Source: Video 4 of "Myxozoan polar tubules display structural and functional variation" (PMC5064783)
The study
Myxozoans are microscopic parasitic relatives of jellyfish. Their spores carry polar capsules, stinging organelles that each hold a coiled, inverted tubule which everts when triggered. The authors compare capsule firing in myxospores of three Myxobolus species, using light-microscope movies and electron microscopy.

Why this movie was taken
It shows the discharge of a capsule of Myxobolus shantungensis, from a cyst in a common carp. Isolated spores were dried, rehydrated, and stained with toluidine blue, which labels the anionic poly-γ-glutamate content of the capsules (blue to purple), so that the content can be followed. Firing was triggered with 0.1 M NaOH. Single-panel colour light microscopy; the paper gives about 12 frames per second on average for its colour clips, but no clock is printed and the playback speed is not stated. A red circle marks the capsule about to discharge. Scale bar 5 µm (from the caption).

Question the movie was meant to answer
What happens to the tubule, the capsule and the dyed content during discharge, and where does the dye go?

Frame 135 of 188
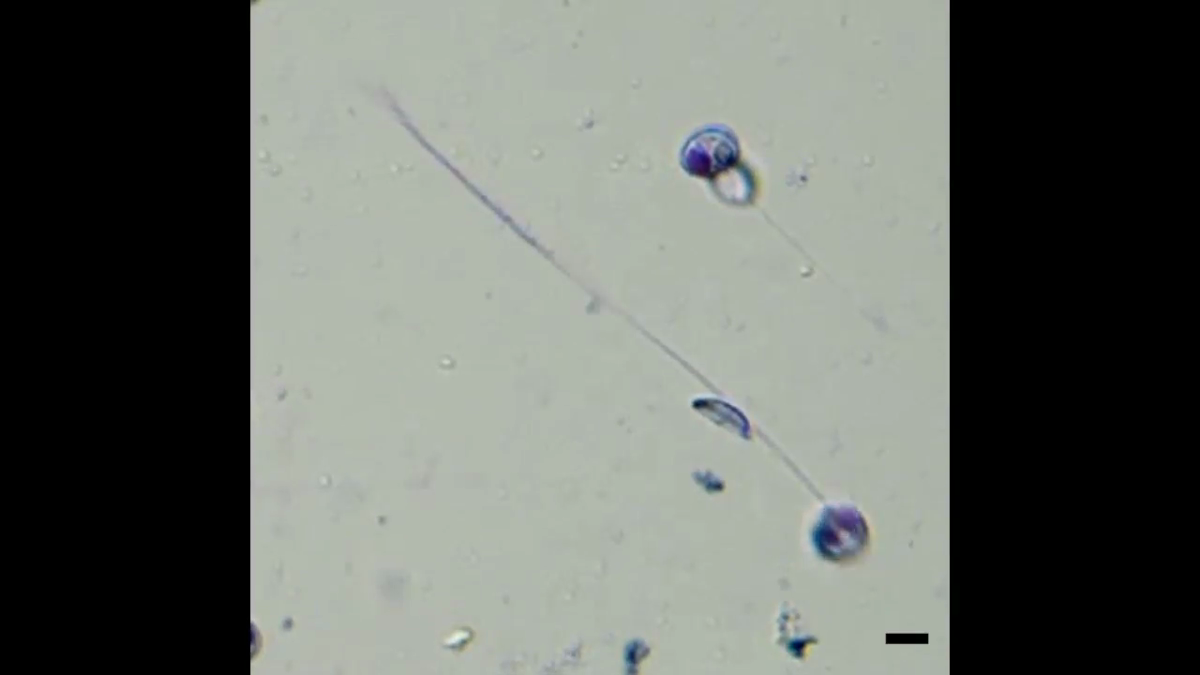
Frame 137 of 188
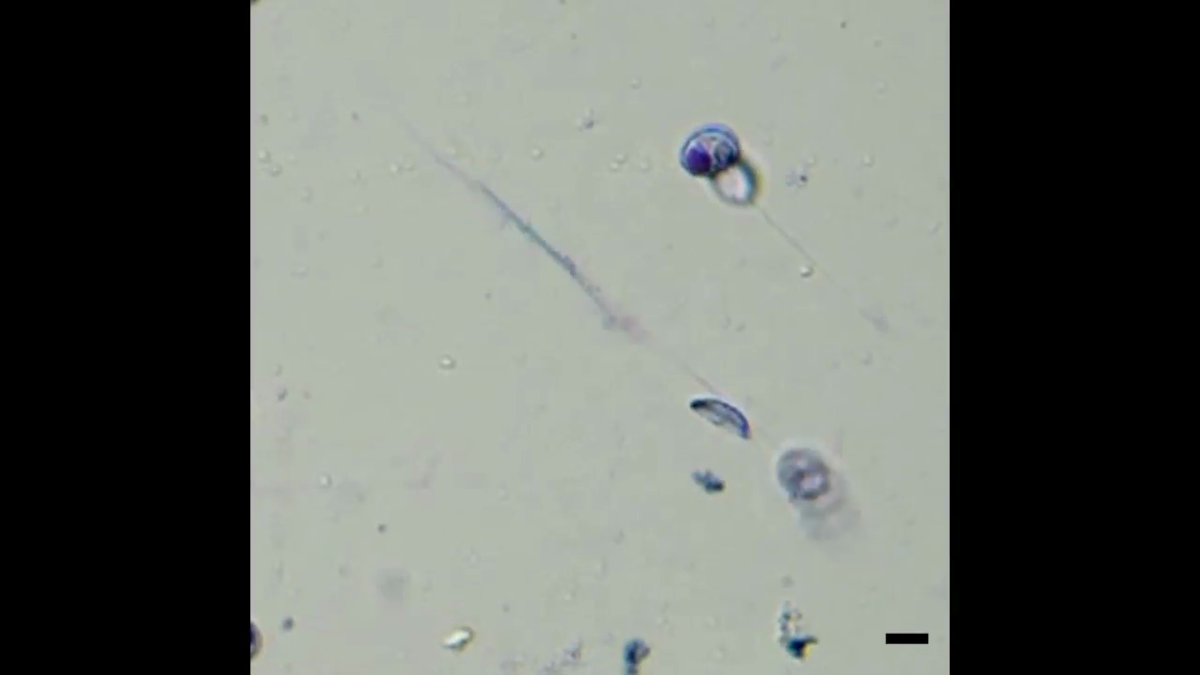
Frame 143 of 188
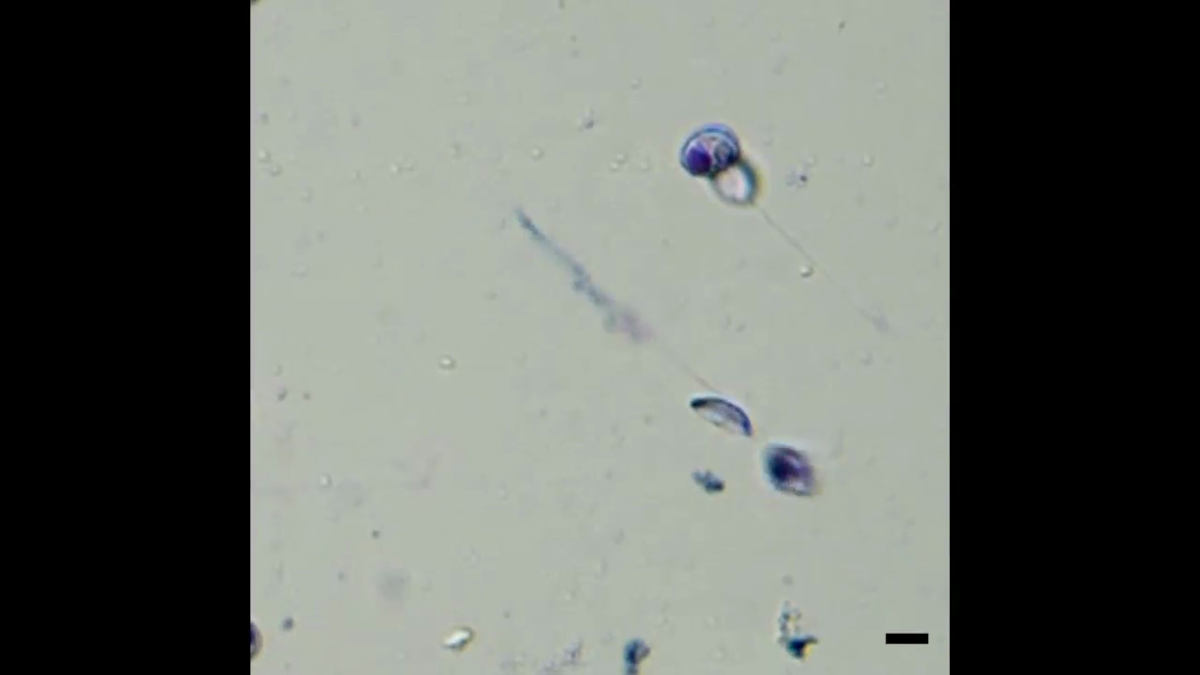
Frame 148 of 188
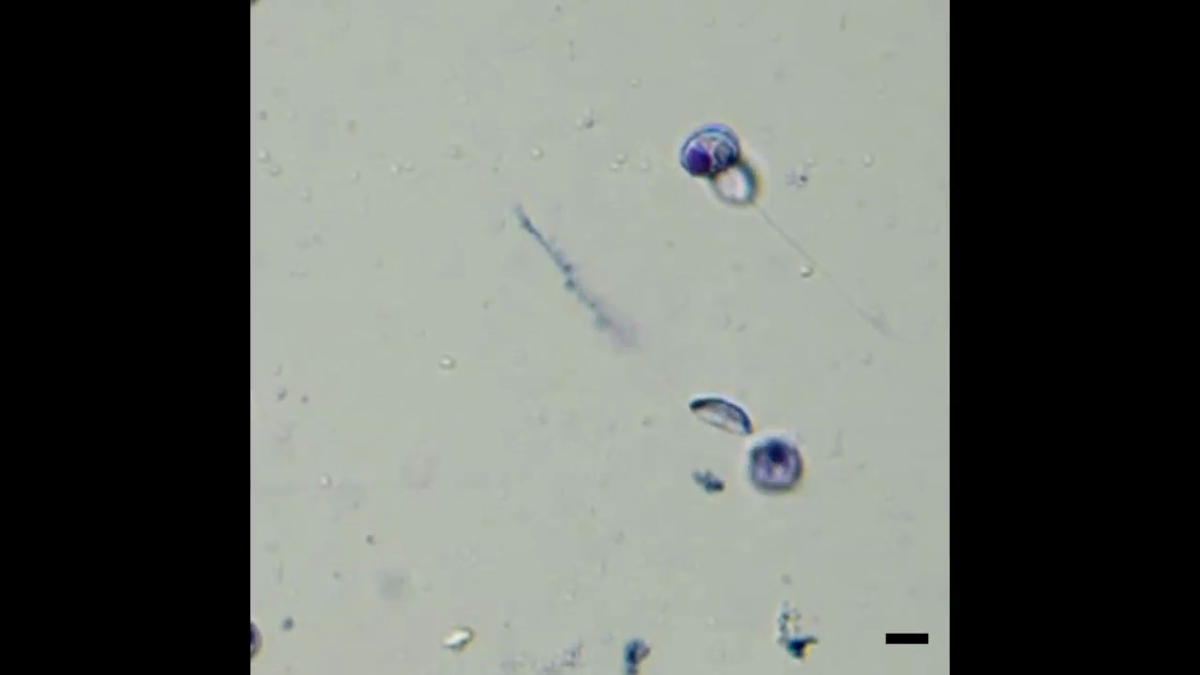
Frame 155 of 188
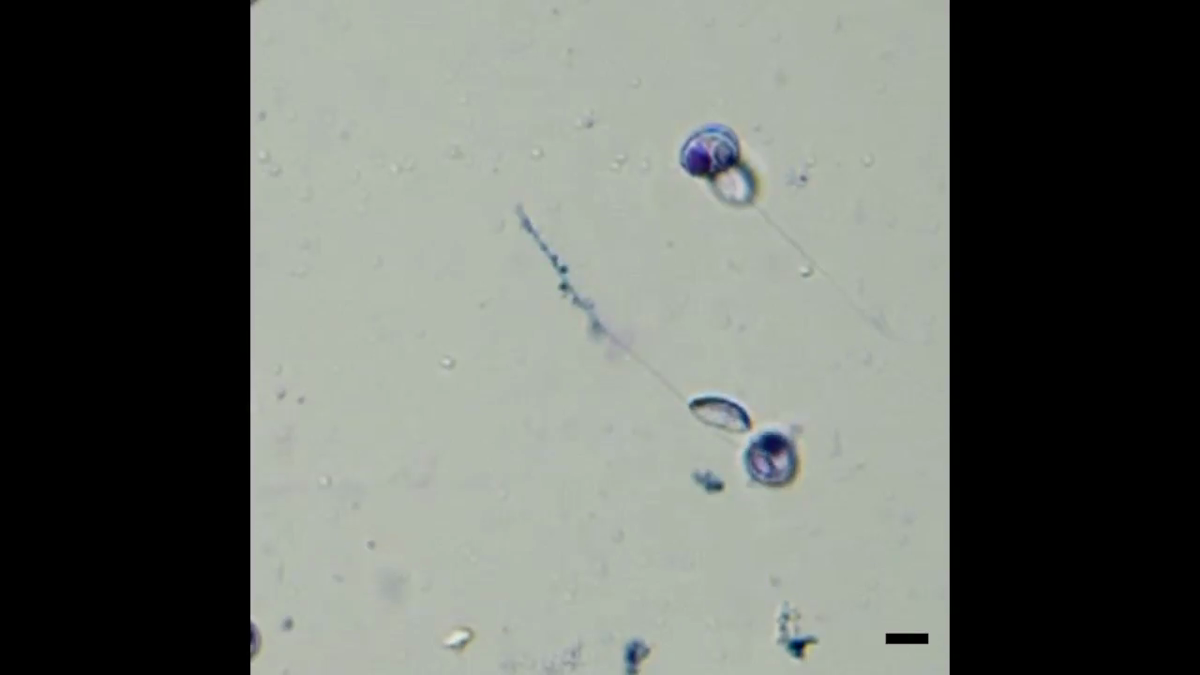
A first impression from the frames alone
The dyed content changes hue as it escapes: purple in the extended tubule, blue in the droplet and beads, lilac in the haze. Seen: at 133 the distal tubule is purple. At 135 it is still mostly purple while the new side droplet is blue-grey beside a lilac patch. From 137 the distal segment is blue to blue-green, and its beads stay so to 188, while the neighbouring haze stays lilac and fades. The notes treat the stain only as darkness. Known: toluidine blue is metachromatic, shifting toward purple when crowded on a dense polyanion, and its hue can also change in strong alkali. Inference: the hue may report where the matrix is or how it is packed. It would be crowded in the closed lumen, then meet the alkaline medium once through the wall and split into a compact persistent phase (beads) and a dispersing phase (haze, or dye released from the polymer). If so, hue marks the moment of wall passage better than darkness does. Defocus colour fringing is the main rival, but the blue persists when the beads come into sharp focus.

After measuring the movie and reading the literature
Dye changes colour as parasite's stinging thread contracts
In one filmed firing of this fish parasite's stinging thread, the dye marking its contents turned from purple to blue within a few frames as the thread shortened, beside a fading lilac cloud, but two filmed threads of a related species also turned bluer with no visible dye escape, so the colour alone does not mark escape.

The mechanism here is untested: no dye spectra, non-alkaline trigger or polymer label exist in these movies. What can be tested is the colour change, and it is real in the single Myxobolus shantungensis firing available.

The dyed content is purple while the tubule is extended and blue once it contracts. Comparing green with red absorption (G/R above 1 is purple, below 1 blue), the distal part reads 1.07-1.17 in frames 111-132, 1.13 at 135, 0.88 at 137 and 0.76 at 140, then stays blue. Correcting for display gamma changes nothing. Red absorption rises while green and blue fall, so the spectrum moved. The droplet at 135 is blue beside a lilac patch. The haze starts strongly magenta, 1.71, and fades to nearly neutral, 1.06.

Artefact is unlikely. Stained debris and undyed thread hold their hue, and beads sharpen without losing their blue. A defocus in Video 5 shows that focus can move the ratio by 0.1-0.15, under half the shift here.

The claim that colour marks passage through the wall is weaker. At 137-140 the blue content is still a narrow line along the thread, and the movie cannot say which side of the wall it is on. In M. cerebralis, where the paper reports no dye release, both firings turn bluer: 1.30 to 0.91-1.00 and 1.10-1.18 to 0.88-0.98. The second overlaps a refocus, so it is the weaker case. In M. klamathellus, both measured firings release magenta material, about 1.1 rising to 1.4-1.8, with no blue phase. Blueing without visible escape, and escape without blueing, both occur.

The best explanation is familiar chemistry. Thiazine dyes absorb at shorter wavelengths when crowded on anionic polymers: 564 against 664 nm for methylene blue with poly-γ-glutamate, about 560 against 630 nm for toluidine blue. Retained content probably loses that crowding as the tubule contracts and alkali, sodium or water mixes in; the magenta cloud may be dye freed into alkali. The M. klamathellus firings show this is not a general rule, and three camera colours cannot separate crowding from deprotonation.

The source paper treats dye only as intensity, from a black-and-white camera, and its cartoon keeps it purple throughout. What is left as new is the timed hue shift and its different course in three species, on one, two and two firings. That species difference may reflect staining or alkali exposure rather than biology. A non-alkaline trigger and a labelled polymer would decide it.

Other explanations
1. First reader's reading: hue marks passage through the wall. About 15%. For: in the 1 firing, the droplet off the thread is blue at 135 while most distal thread is purple. Against: the lilac haze is also outside the thread line but is the most magenta material; escaped M. klamathellus content is magenta in 2 of 2 firings; M. cerebralis turns bluer without visible escape in 2 of 2. Whether blue material at 137-140 is inside or outside the wall is not resolved.
2. Purely alkaline dye chemistry: free or deprotonated dye is magenta and disperses, bound dye stays blue. About 20%, and may be part of the leading account. For: the dispersing fraction is magenta in both releasing species, 1.2-1.8. Against: the alkaline colour is general knowledge; no open spectrum was found.
3. Defocus or colour fringing. About 4% as the whole cause. Focus can move the ratio by 0.1-0.15, but the blue persists as beads sharpen.
4. Compression, chroma subsampling, white balance or frame blending. About 1%. Static objects hold their hue and the shift lasts more than 50 frames.

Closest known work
Nearest for the chemistry: PMC13249132 (passages opened): methylene blue with poly-γ-glutamate gains absorbance at 564 nm and loses it at 664 nm. Same polymer family, sister dye; a plate assay, not alkaline, no discharge.
PMC12112939 (passages opened): toluidine blue moves from 630 to 560 nm with anionic polysaccharides on raft liposomes. Same dye and principle; pH 7.0, no organelle.
Nearest for the biology: PMC5064783 (source, opened): same movies; dye movement and release, not colour.
PMC5566210 (passages opened): Ceratonova shasta capsules loaded with toluidine blue or acridine orange, fired with 0.1 M NaOH; dye retained. No hue time course in the passages read.
PMC3944512 (passages opened): toluidine blue delivered to skin by sea-anemone capsules; blue spots only.
Left as new: the timed hue shift along a firing tubule, and its different course in three Myxobolus species (1, 2 and 2 firings).

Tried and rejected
The first band analysis clipped part of the proximal thread and its debris boxes missed their targets; replaced by checks. A check returned no output. The first M. cerebralis measurement included a black overlay arrow; redone in checks. A check frames 349-409 caught only part of that thread and are not used. The debris refocus control in a check fell below threshold and says nothing. Measurements against the leading account: no blue phase in M. klamathellus; M. cerebralis hue partly entangled with focus; intact capsule content drifts 1.26 to 1.16 without firing; late tip beads drift back to 0.85. Inside versus outside the wall at 137-140 could not be decided. Searches for alkaline toluidine blue spectra and for metachromasia in discharging nematocysts found no direct match; coverage is open PMC titles and abstracts only.

